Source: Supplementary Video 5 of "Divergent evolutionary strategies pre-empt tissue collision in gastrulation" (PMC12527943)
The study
The authors compare gastrulation across fly species and use genetics, optogenetics and live imaging in Drosophila melanogaster to ask what the cephalic furrow (CF), a transient epithelial fold at the head–trunk boundary, does mechanically.

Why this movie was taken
It combines loss of btd, a transcription factor gene needed for CF formation, with loss of head cell division or trunk elongation. Six living embryos are shown in lateral surface projection, with the membrane marker 3xmScarlet-CaaX in grey. Left column, top to bottom: control; stg mutant (lacks zygotic Cdc25, which drives mitosis in the mitotic domains); khft (knirps hunchback forkhead tailless quadruple mutant, used to abolish germband extension). Right column: btd RNAi alone, in stg, and in khft. Two-photon imaging, one frame per 90 s; the clock runs from -4:30 to 57:00 min:s, with zero at gastrulation onset. Scale bars 30 µm. Authors' arrows: white, posterior midgut invagination; yellow, CF; magenta, any other infolding at the head–trunk boundary.

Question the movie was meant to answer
How do cell division and germband extension affect tissue shape at the head–trunk boundary, with and without btd knockdown?

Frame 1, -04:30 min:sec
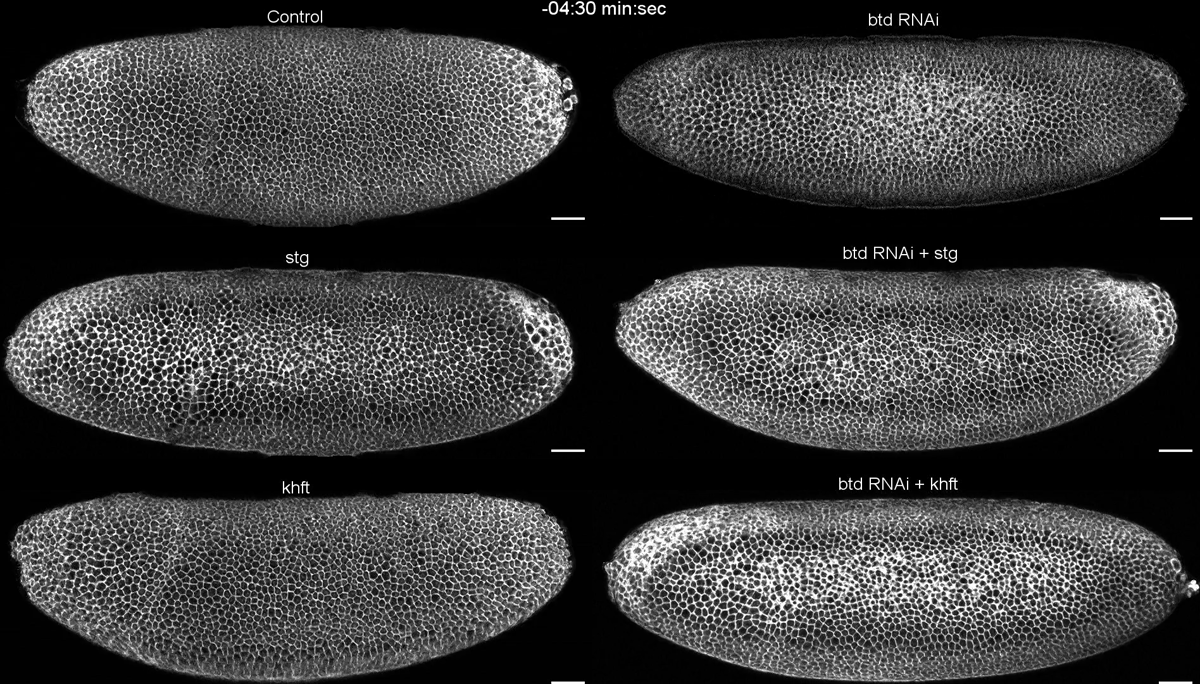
Each embryo is a single epithelial sheet, finishing cellularization around a central yolk and enclosed by a stiff vitelline envelope, so tissue that expands has little room except to buckle inward. CaaX-anchored mScarlet outlines the cell membranes, showing a nearly continuous mosaic of small polygonal cells, with larger, rounder pole cells marking the posterior end in several embryos.

From other work, overlapping Btd and Even-skipped specify a narrow band of initiator cells at the head–trunk boundary. These cells shorten along their apical–basal axis and start the CF. Soon afterwards, Cdc25/String triggers mitosis in head domains, where rounding cells spread over more surface, while the trunk elongates by cell intercalation and the posterior midgut moves dorsally. The head and trunk could therefore press on each other at their boundary. Removing mitosis (stg) or germband extension (khft), with and without btd, tests which movement loads that boundary and whether the CF absorbs the load.

All six sheets are still largely smooth, with no deep fold or midgut invagination. The btd-intact embryos already show a faint transverse line of altered cell outlines at the head–trunk boundary, clearest in stg, probably the earliest initiator-cell behaviour. I see no comparable line in the btd RNAi embryos, consistent with lost CF specification.

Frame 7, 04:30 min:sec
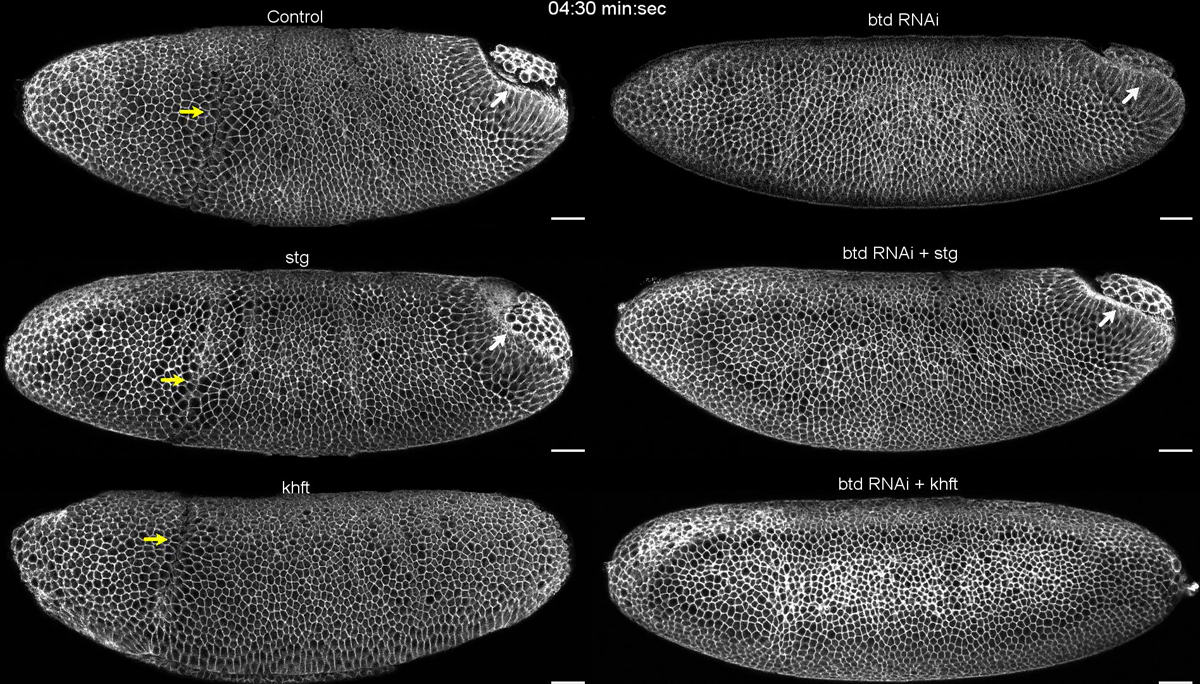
Two genetically separate folding programmes have now started. In the three btd-intact embryos, the faint line noted earlier is becoming the CF: initiator cells sink below the surface, leaving a narrow transverse groove. It forms in stg and khft too, and no clear mitotic rounding or trunk elongation is visible yet, so the CF seems to begin through its own patterned cell shortening rather than being squeezed in by neighbours. The btd RNAi embryos still lack a comparable groove.

At the posterior, the midgut primordium flattens and then indents in control, stg and both khft-free btd RNAi embryos, carrying the pole cells dorsally and stretching adjacent cells toward the pocket. In other work, Fog–Rho–myosin signalling drives this apical constriction. Both khft posteriors stay smooth, as expected without tailless, which helps specify this primordium.

Lateral trunk cells lengthen dorsoventrally in control and btd RNAi, probably pulled by mesoderm invaginating out of view.

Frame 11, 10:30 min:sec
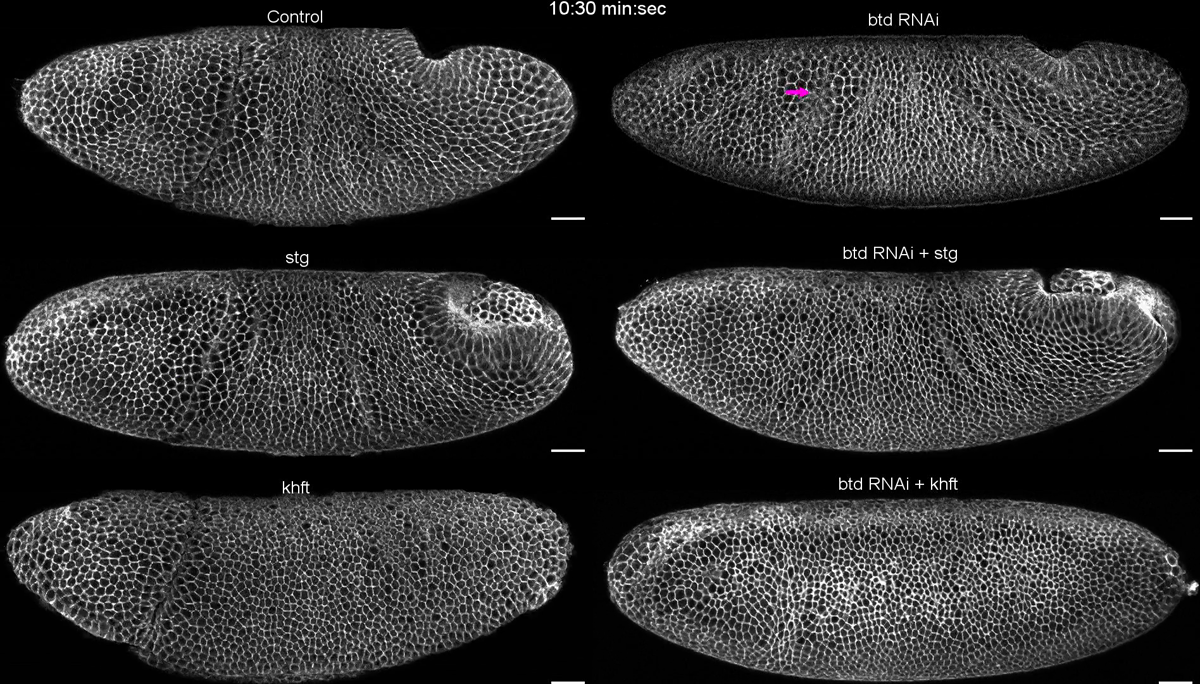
Germband extension is now pushing the trunk toward the head in the four embryos that can extend. The midgut pockets have advanced along the dorsal side, and cells trailing around the posterior pole are stretched and realigned toward the pocket. The pocket's front lies about 74–77% of the way along the embryo in control, btd RNAi and btd RNAi + stg, and somewhat farther back in stg. Pole cells still in view in both stg embryos thus do not show a general delay; how the embryo is rolled under the lens also affects that. Both khft trunks stay nearly static.

The CF narrows in all three btd-intact embryos, most sharply in khft. Because it does so in a static trunk, an actively driven fold gains support.

In btd RNAi alone, a shallow, diffuse infolding appears late at the head–trunk boundary, among enlarged head cells that may be entering mitosis. Its lateness suggests passive buckling under compression. Both double-perturbed embryos remain unfolded there. Since btd RNAi + stg has extended about as far as btd RNAi, its smooth boundary points to head mitosis as a needed part of the load at this stage.

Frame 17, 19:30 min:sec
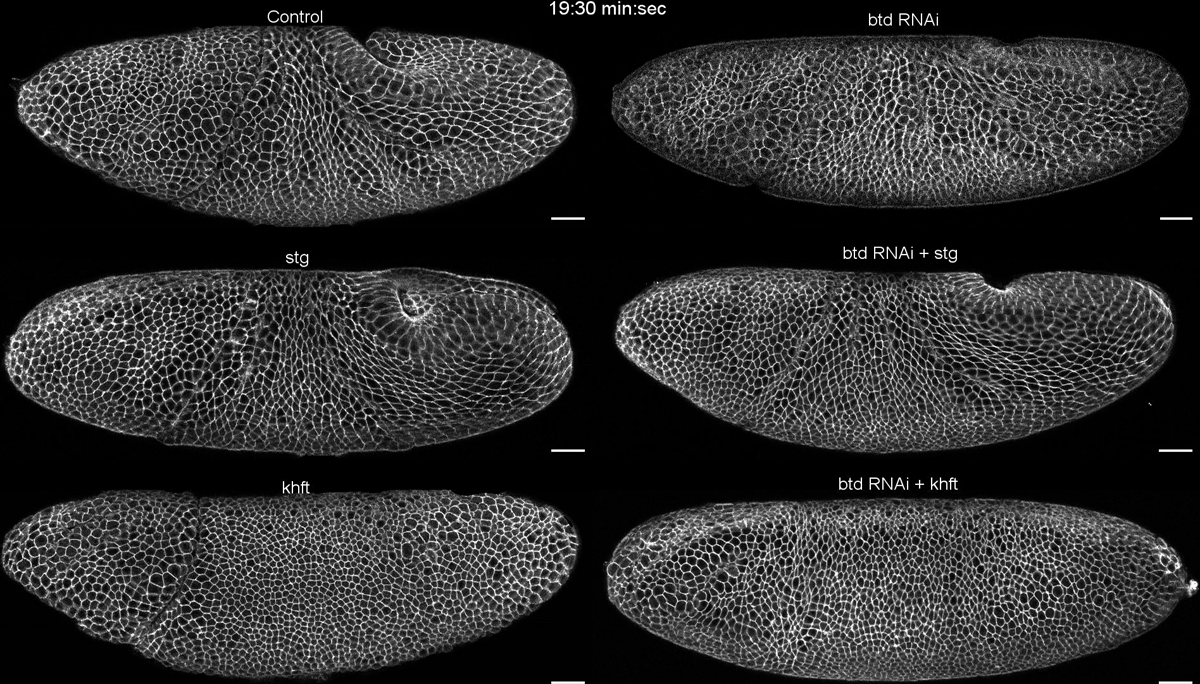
Two expansions now coincide: mitotic domains enlarge and round up where Cdc25 is present, while germband extension drives the trunk forward in the four embryos without khft. Control and btd RNAi heads show patches of large, rounded cells, and the btd RNAi trunk already has some, whereas both stg heads keep smaller, fairly uniform ones. Trunk cells shear into streams curving around the posterior, and both stg midgut pockets advance, taking in or hiding their pole cells.

In btd RNAi, the head–trunk infolding fades from the lateral surface by 18:00, leaving a ventral notch. The surface has probably closed over a fold rather than flattened: in the authors' cross-section view of this genotype, tissue at the boundary bulges inward from about 12:00 and by 19:30 reaches at least 14 µm below its neighbours. The buckle is therefore deepening out of sight. The CF persists in all btd-intact embryos.

The btd RNAi + stg trunk has extended as far as that of btd RNAi, yet its boundary shows only a faint oblique line, so extension alone has not yet folded it. btd RNAi + khft also lacks a clear fold despite enlarged head cells, so a deep buckle at this stage probably needs both loads.

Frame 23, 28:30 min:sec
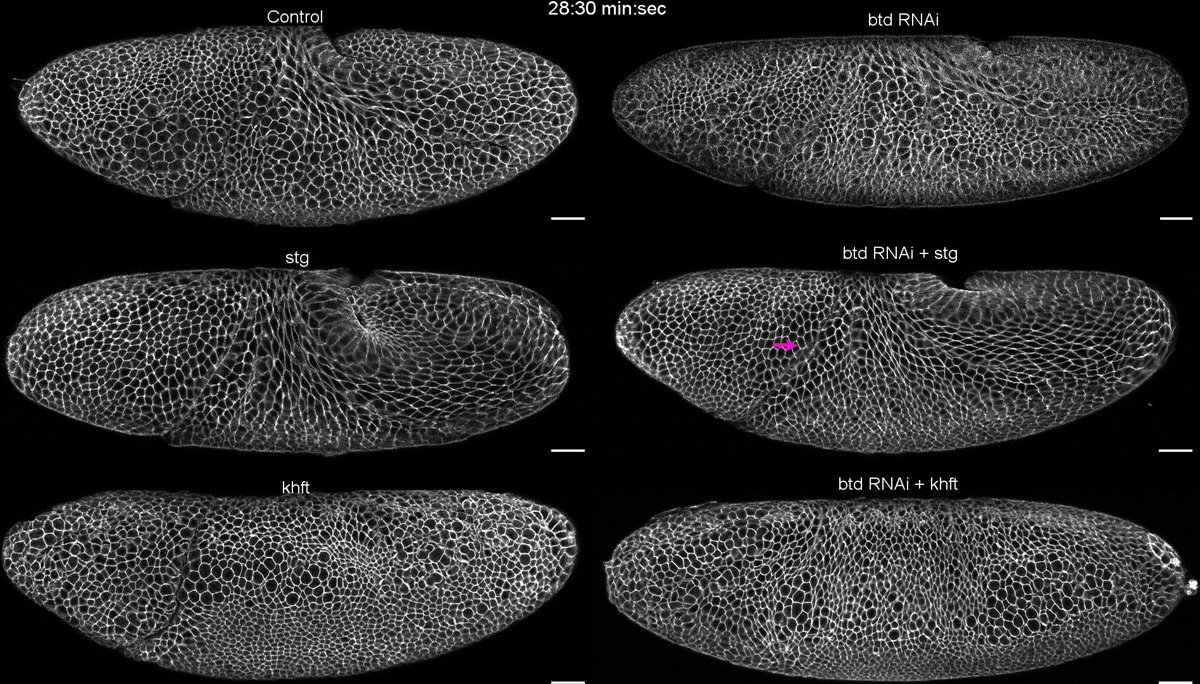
Germband extension without mitosis now infolds the head–trunk boundary, but only slightly. In btd RNAi + stg, the faint oblique line becomes a clearer crease, which the authors' arrow marks from 24:00, while the head cells stay fairly small and uniform. In the authors' cross-section view, cells there fan around a small surface notch and the sheet's inner face sinks only about 8 µm, whereas in btd RNAi at 24:00 it sinks 20 µm or more, although that fold hardly shows at the surface. Losing mitosis therefore delays and greatly weakens the buckle without quite abolishing it.

Mitosis without extension has not folded the boundary so far. In both khft embryos, large rounded cells spread through dorsolateral trunk domains, crowding neighbours into compact bands, yet btd RNAi + khft forms no distinct boundary fold. Its expansion is probably absorbed locally. Rounded cells now occupy control and btd RNAi trunks widely, but not those of the stg embryos, as expected without Cdc25.

The stg midgut opening narrows to a slit and draws surrounding cells into radial spokes as it internalises the pole cells. The CF still persists in stg and khft; in control, its seam is clearest ventrally.

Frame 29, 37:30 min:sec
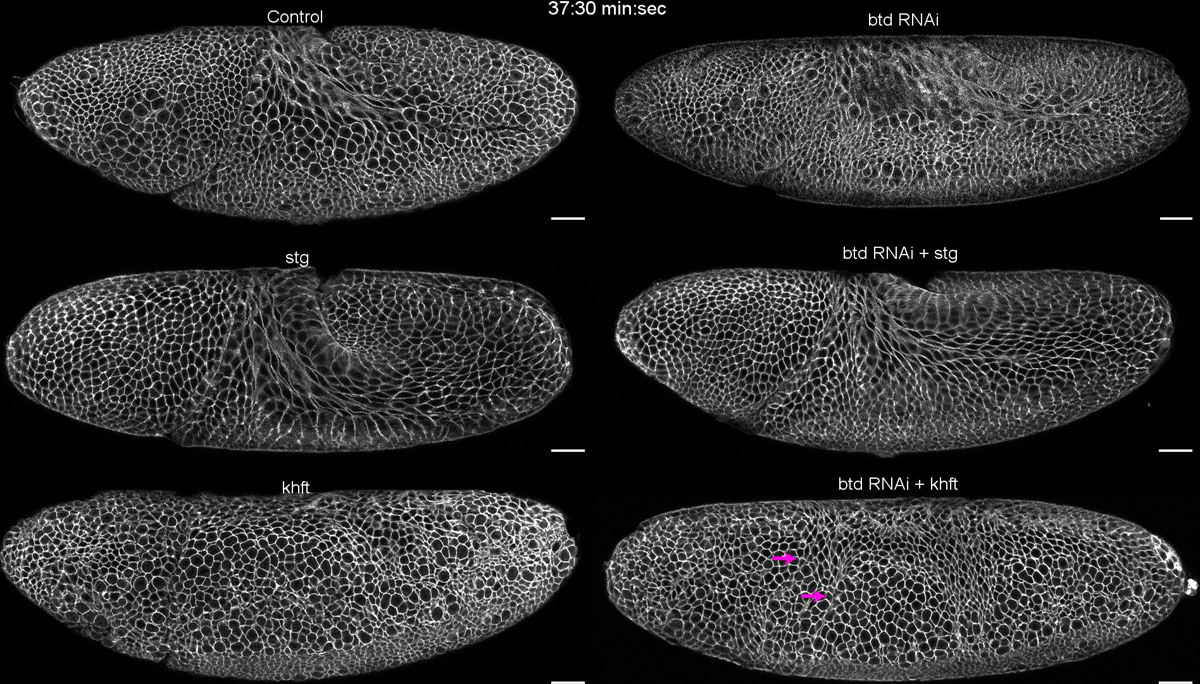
Mitosis without germband extension also disturbs a boundary that lacks a CF, though only weakly. In btd RNAi + khft, enlarged, rounded cells spread across the lateral trunk while narrower cells stay crowded at the head–trunk boundary, where the authors mark small infoldings from 36:00. In their cross-section view the outer surface stays almost flat and rounded cells mainly bulge toward the yolk. Each expansion alone thus yields late, small infoldings, consistent with the deeper btd RNAi buckle needing both.

The btd RNAi + stg crease outlasts its arrow, which stops after 30:00: an oblique line with a ventral notch is still plain at 37:30, while the head cells remain fairly uniform.

The khft CF changes at the surface, its lateral cleft fading to a faint seam and a ventral notch as dividing cells fill the trunk. Swelling neighbours may be pressing its lips together, or the fold may be opening; a surface view cannot tell. The stg seam is still visible.

Germband extension continues slowly in the four competent embryos. Cells ahead of the midgut are drawn into thin strands, probably flattening amnioserosa, and in btd RNAi a dim, outline-poor patch opens among them from about 36:00.

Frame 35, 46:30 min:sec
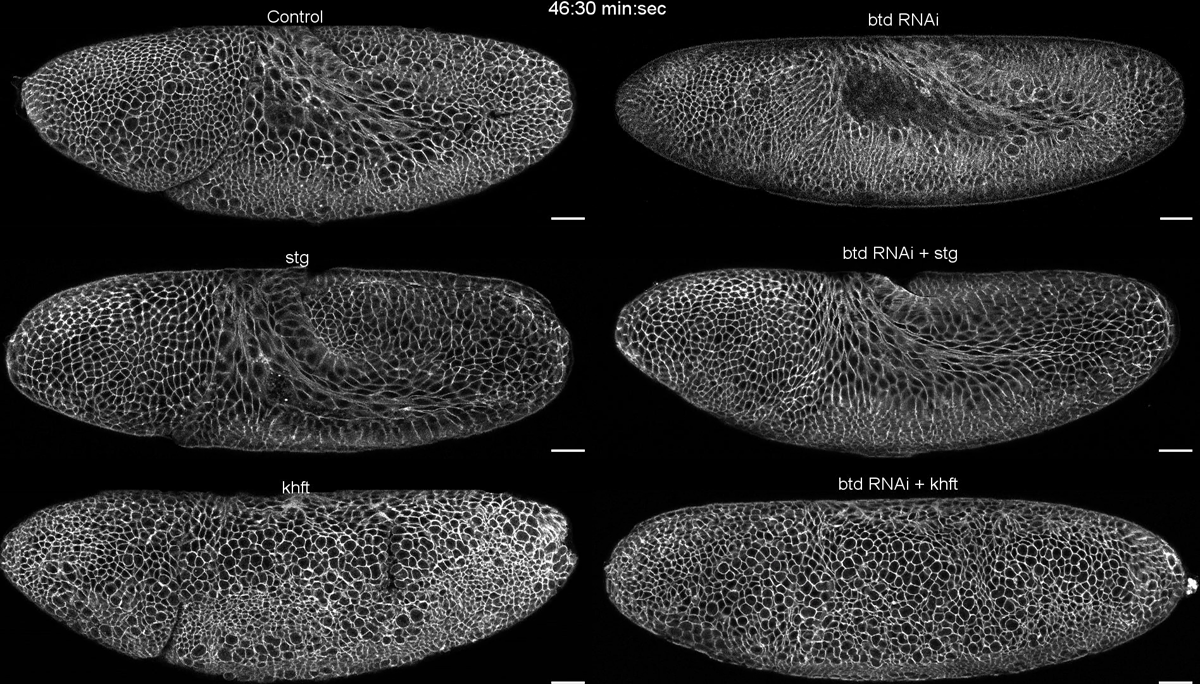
Late folding in khft now spreads beyond the CF. In its posterior trunk, a band of small, crowded cells between enlarged dividing domains caves in as a transverse cleft around 42:00–43:30, then narrows without disappearing. This is probably mitotic crowding with no germband extension to relieve it, although residual posterior patterning could contribute. Having a CF thus does not prevent buckling far from it. The khft CF seam is sharp again, extending dorsally from its ventral notch, so its earlier fading was not lasting unfolding. The control's ventral seam lengthens too, probably as the head's edge overlaps the trunk, while the stg seam fades into ordinary cell outlines.

Without a CF, the boundary recovers. The btd RNAi + khft infoldings lose their arrows after 42:00 and leave a nearly smooth mosaic; the btd RNAi + stg crease fades between about 42:00 and 45:00. In the authors' cross-section view, the deep btd RNAi bulge has also flattened out by then. All three behave as transient, probably passive buckles.

Between head and germband, amnioserosa cells probably keep thinning: a dim, outline-poor patch enlarges in btd RNAi and appears in control and stg, though tissue dipping below the projected layer would look similar.

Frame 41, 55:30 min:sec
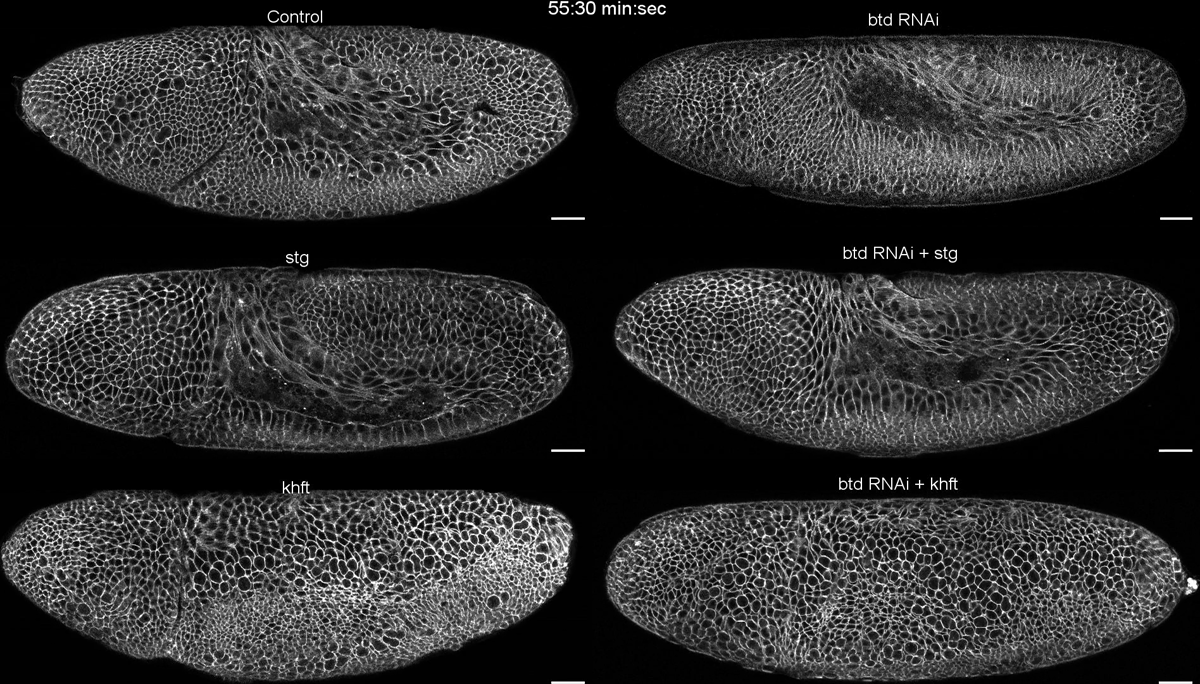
The folds are now relaxing, including the late one in the khft trunk. Its posterior cleft shrinks from about 48:00, breaks up from 51:00 and is nearly gone by 55:30, leaving a faint band of crowded cells. The nearby dividing domains hardly change in typical cell size and still hold rounded cells, so a fall in mitotic swelling is not clearly what releases it; cells may instead rearrange. Its brief life favours a passive buckle over a patterned fold, though patterned folds can unfold too.

The CF is probably also returning tissue to the surface: in khft the seam thins, though a narrow slit remains, and the ventral notch shallows; in control the notch flattens, leaving an oblique ventrolateral groove. All btd RNAi boundaries remain without a deep fold.

In both stg embryos, the dim region between the germband arms enlarges, spreading backward in stg and becoming obvious in btd RNAi + stg from about 48:00–51:00. Probable amnioserosa thinning therefore needs neither zygotic Cdc25 nor a CF, and absence from both khft embryos ties it to germband extension or their altered patterning.

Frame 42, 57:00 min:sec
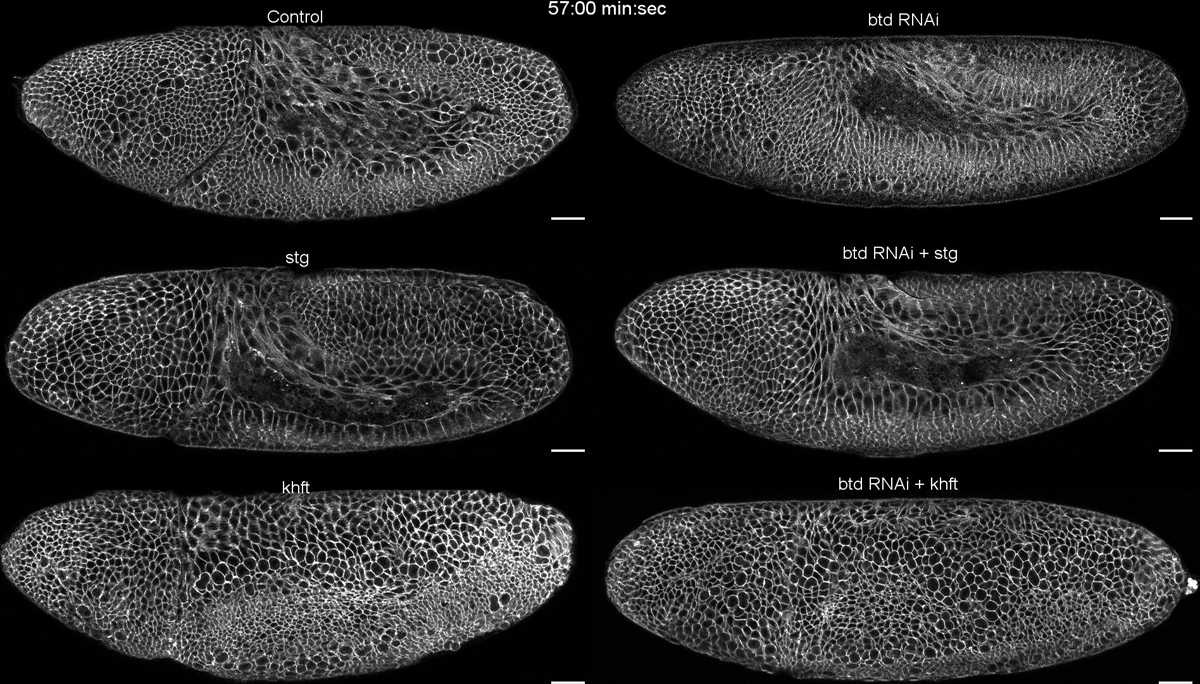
The six epithelia barely change over these last 90 s, and no new fold appears, so the sheets are settling rather than continuing to buckle. In khft, the lateral CF seam fades a little further into ordinary cell outlines, consistent with continued unfolding, while control keeps its oblique groove. Rounded cells still fill much of the btd RNAi + khft trunk beside a nearly smooth head–trunk boundary. Rounded cells alone therefore do not keep that boundary folded at this stage; probably the expansion has been accommodated by cell rearrangement and shape change.

Across the movie, the CF formed early without mitosis or germband extension. The btd-depleted boundary folded later, and its infolding was delayed and reduced when either expansion was removed. This supports the CF as a patterned fold that takes up compression in advance, and a full buckle as the product of both loads together. One embryo per condition, surface-only views and khft's broad patterning defects limit how far the two loads can be separated or compared.

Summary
Gastrulation sets several tissue movements going within one confined epithelial sheet. The CF forms first at the head–trunk boundary: a faint line precedes onset in embryos with btd, becoming a groove by 4:30 and narrowing by 10:30, before extensive mitosis and even in the nearly static khft trunk. This fits active, patterned shortening of initiator cells, known from other work.

Expansion follows. The midgut pocket and germband advance in the four embryos without khft, while rounded mitotic cells appear in those with Cdc25, first in the head (about 10:30–19:30) and in the trunk from about 19:30–24:00. Without btd, the boundary infolds later and temporarily. With both expansions, folding starts at 10:30; it fades from the surface by 18:00, but the authors' cross-section view shows it deepening beneath and lasting to about 37:30. Extension alone gives a small crease, arrowed at 24:00–30:00 and visible to about 42:00. Mitosis alone gives small infoldings at 36:00–42:00. These folds look passive.

By 57:00 the btd-depleted boundaries are nearly smooth. The lateral CF seam has faded in stg and is fading in khft, while control retains an oblique groove. Probable amnioserosa thins between the germband arms.

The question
Largely answered, with help from the cross-section view. With btd intact, loss of mitosis or extension leaves early CF formation in place (4:30, 10:30), and I saw no additional boundary fold, although khft buckles farther back. With btd depleted, removing either expansion delays and strongly reduces buckling. The inner face of the sheet sinks 20 µm or more with both loads, about 8 µm with extension alone, and with mitosis alone the outer surface stays nearly flat. A slow trunk does not explain the weak btd RNAi + stg fold, because its midgut pocket keeps pace with btd RNAi (about 77 and 76% of embryo length at 10:30, 69 and 68% at 19:30). Mitosis and extension therefore probably combine to compress the boundary, and the CF probably absorbs that compression. An independent study reached a similar view: losing either mitosis or extension suppressed the ectopic folds of CF mutants (PMC12527948).

The movie does not show that the loads simply add: there is one embryo per condition, khft disrupts broad patterning, and surface views give no fold depth. A btd-depleted embryo lacking both expansions is missing.

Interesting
1. A transverse cleft appears in the posterior khft trunk at 42:00–43:30, between enlarged dividing domains, and is nearly gone by 55:30. Crowding may buckle any unrelieved boundary, though residual patterning could position it. Moderately sure. Test: add stg to khft, and map the cleft against segmentation markers in cross-section.

2. A dim patch grows between the germband arms in all four extending embryos, though it stays small in control, and neither khft embryo shows one. Extension may stretch amnioserosa cells thin, without needing zygotic Cdc25. The association is clear; the cell identity and cause are uncertain. Test: follow an amnioserosa marker in depth, and block extension without khft's patterning defects.

3. The btd RNAi buckle vanishes from the lateral surface by 18:00 while the cross-section view shows tissue still folded inward for nearly 20 min more. Rounding cells may close the surface over the fold, so a smooth surface need not mean relaxation. Fairly sure of the mismatch, unsure of its cause, and the two views may not be the same embryo. Test: image surface and depth together, following the infolded cells individually.

